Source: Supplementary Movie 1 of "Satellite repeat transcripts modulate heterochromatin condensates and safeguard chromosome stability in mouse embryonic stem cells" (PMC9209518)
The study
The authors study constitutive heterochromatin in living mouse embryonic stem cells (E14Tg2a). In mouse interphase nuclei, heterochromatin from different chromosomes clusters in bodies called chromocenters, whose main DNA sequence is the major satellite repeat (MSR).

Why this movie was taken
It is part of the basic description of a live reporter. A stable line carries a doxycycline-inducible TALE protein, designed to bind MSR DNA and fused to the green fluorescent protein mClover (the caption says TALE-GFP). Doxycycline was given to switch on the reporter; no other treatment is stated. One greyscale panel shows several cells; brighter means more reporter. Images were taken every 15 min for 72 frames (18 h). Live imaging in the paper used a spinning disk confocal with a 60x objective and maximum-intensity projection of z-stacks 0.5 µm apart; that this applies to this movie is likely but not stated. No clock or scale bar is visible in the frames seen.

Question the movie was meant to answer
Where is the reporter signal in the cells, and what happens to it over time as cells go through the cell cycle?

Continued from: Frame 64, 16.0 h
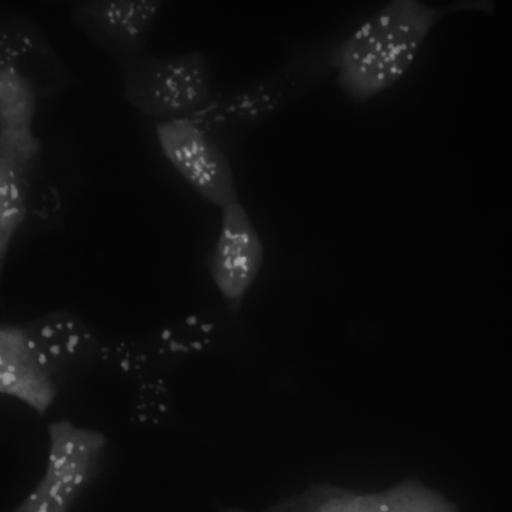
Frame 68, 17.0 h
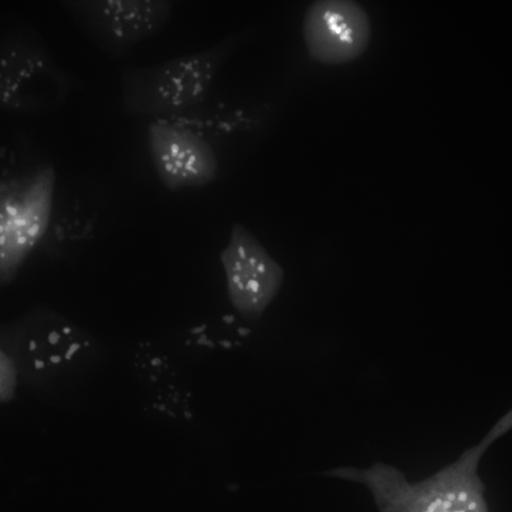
The bright upper-right cell enters mitosis, while the central daughters now visibly rebuild chromocenters. The upper-right cell carried its many foci out of view by 16.5 h; a rounded edge at the same place at 16.7 h and a round cell with a compact, lumpy plate of satellite DNA at 17.0 h are most likely the same cell. This favours early condensation over mere flattening for its dispersed foci at 16.0 h. The plate is brighter than those foci, probably because packing and cell thickness stack the TALE-marked DNA in projection.

The central daughters stay joined at the neck at 16.2 h and appear apart by 16.5 h, about 2 h after segregation, though a thread too faint to see could persist. In both, crowded pieces give way to fewer, rounder bodies by 16.7-17.0 h, and the lower one keeps one dominant focus. Gradual coalescence probably contributes, but nuclear relaxation after stretching may also round and separate them. Neighbouring dim cells largely keep their focus patterns, so this regrouping is specific to the recently divided pair.

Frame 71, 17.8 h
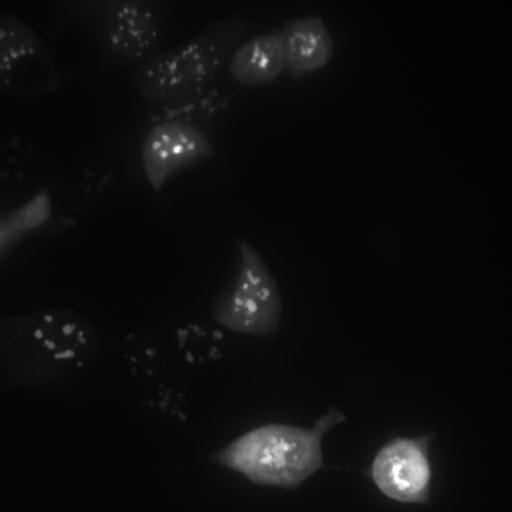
Two cells complete chromosome segregation, and TALE reporter again stays on the satellite DNA. The upper-right cell tightens its plate at 17.2 h and has become two daughters by 17.5 h. At 17.8 h both are rounded, with short, irregular satellite pieces.

The lower bright cell moves faster. Its branched body with separate foci at 17.0 h becomes a rounded cell with one broad, plate-like mass by 17.2 h, then an elongated cell with sets at opposite poles by 17.5 h. Small foci between those sets could be lagging satellite DNA, but their fate is unclear. By 17.8 h the left daughter has respread with a loosened cluster, while the right stays round around a curved mass; a faint thread between them is probably an intercellular bridge or a retraction fibre.

The upper central daughter, about 3 h after division, now shows fewer, rounder chromocenters. This fits coalescence, although their clumping at 17.5 h shows how much viewing angle or nuclear shape matters. Its sister keeps its dominant focus.

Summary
In these mouse embryonic stem cells, the satellite repeats of several chromosomes cluster into chromocenters during interphase, and mitosis takes those clusters apart and forces the daughters to rebuild them. The TALE-mClover reporter marks nuclear foci over a darker nucleoplasm, with a diffuse cytoplasmic pool. Expression varied widely, and early brightening suggests continued accumulation. In the isolated cell, large chromocenters kept a recognisable pattern for hours while the nucleus turned about 60° anticlockwise (2.8-3.6 h) and then about 200° clockwise (4.3-7.9 h). They then broke from about 6 resolvable bodies into about 15 (8.6-10.4 h), formed a metaphase plate (10.9 h) and were divided between two daughters (11.4 h). Other cells also aligned and segregated their satellite DNA, including divisions near 2.3, 3.6, 3.8-4.1, 9.1, 13.7, 14.5 and 17.5 h. Segregated sets loosened within about 15-30 min, but most daughters still held fine or irregular foci 1-3 h later. After that they diverged: some regained coarser, rounder bodies within about 3-4 h, whereas the isolated cell's daughters still held small, fading foci over 6 h after division. Cells also migrated vigorously, and their nuclei bent and stretched while chromocenters mostly stayed separate.

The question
The movie answers the question clearly at a descriptive level. In interphase the reporter concentrates at discrete nuclear foci (3.0 and 5.3 h). It remains on the chromosomes through mitosis, as a plate (10.7-10.9 h) and as segregating sets (2.3, 11.4, 17.5 h). It then marks many small foci in young daughters, which in some cells become fewer and larger (16.2-17.8 h) and in others stay fine to the end. Diffuse reporter stays mainly cytoplasmic in interphase and fills the nuclear space at mitosis. The answer is only partial on identity and mechanism: no second DNA or satellite marker is shown, projection can merge foci, and persistent signal does not show whether individual molecules stay bound or exchange.

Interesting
1. Chromocenters fragment before alignment (isolated cell, 8.6-10.4 h; upper colony cell, from 8-11 to over 20 foci by 12.4-12.7 h before its plate at 13.4 h; central cell, 13.2-13.9 h). Early condensation may pull clustered pericentromeres apart; their dissociation at mitosis is known in mouse cells (PMC7349813). I am fairly sure of the sequence, less of the cause. Image a histone marker and a cell-cycle reporter in 3D at shorter intervals, with and without condensin depletion.

2. One dim daughter kept an arc of joined satellite bodies for roughly 12 h after division, then it partly separated near 15.5 h, so contact need not lead to fusion. Persistence is likely; the links could reflect a nucleolar surface, incomplete coalescence or an effect of TALE binding. Test with a nucleolar marker, photobleaching within the assembly, and DNA FISH in cells with and without doxycycline.

3. Whole chromocenter patterns rotated almost rigidly, in both directions, and flattened chromocenters became round again (5.1-6.3 h). Nuclear rotation is convincing; reversible deformation is plausible but orientation-dependent. Test by fast 3D tracking with a lamina marker while inhibiting actomyosin, dynein or nucleus-cytoskeleton linkage.

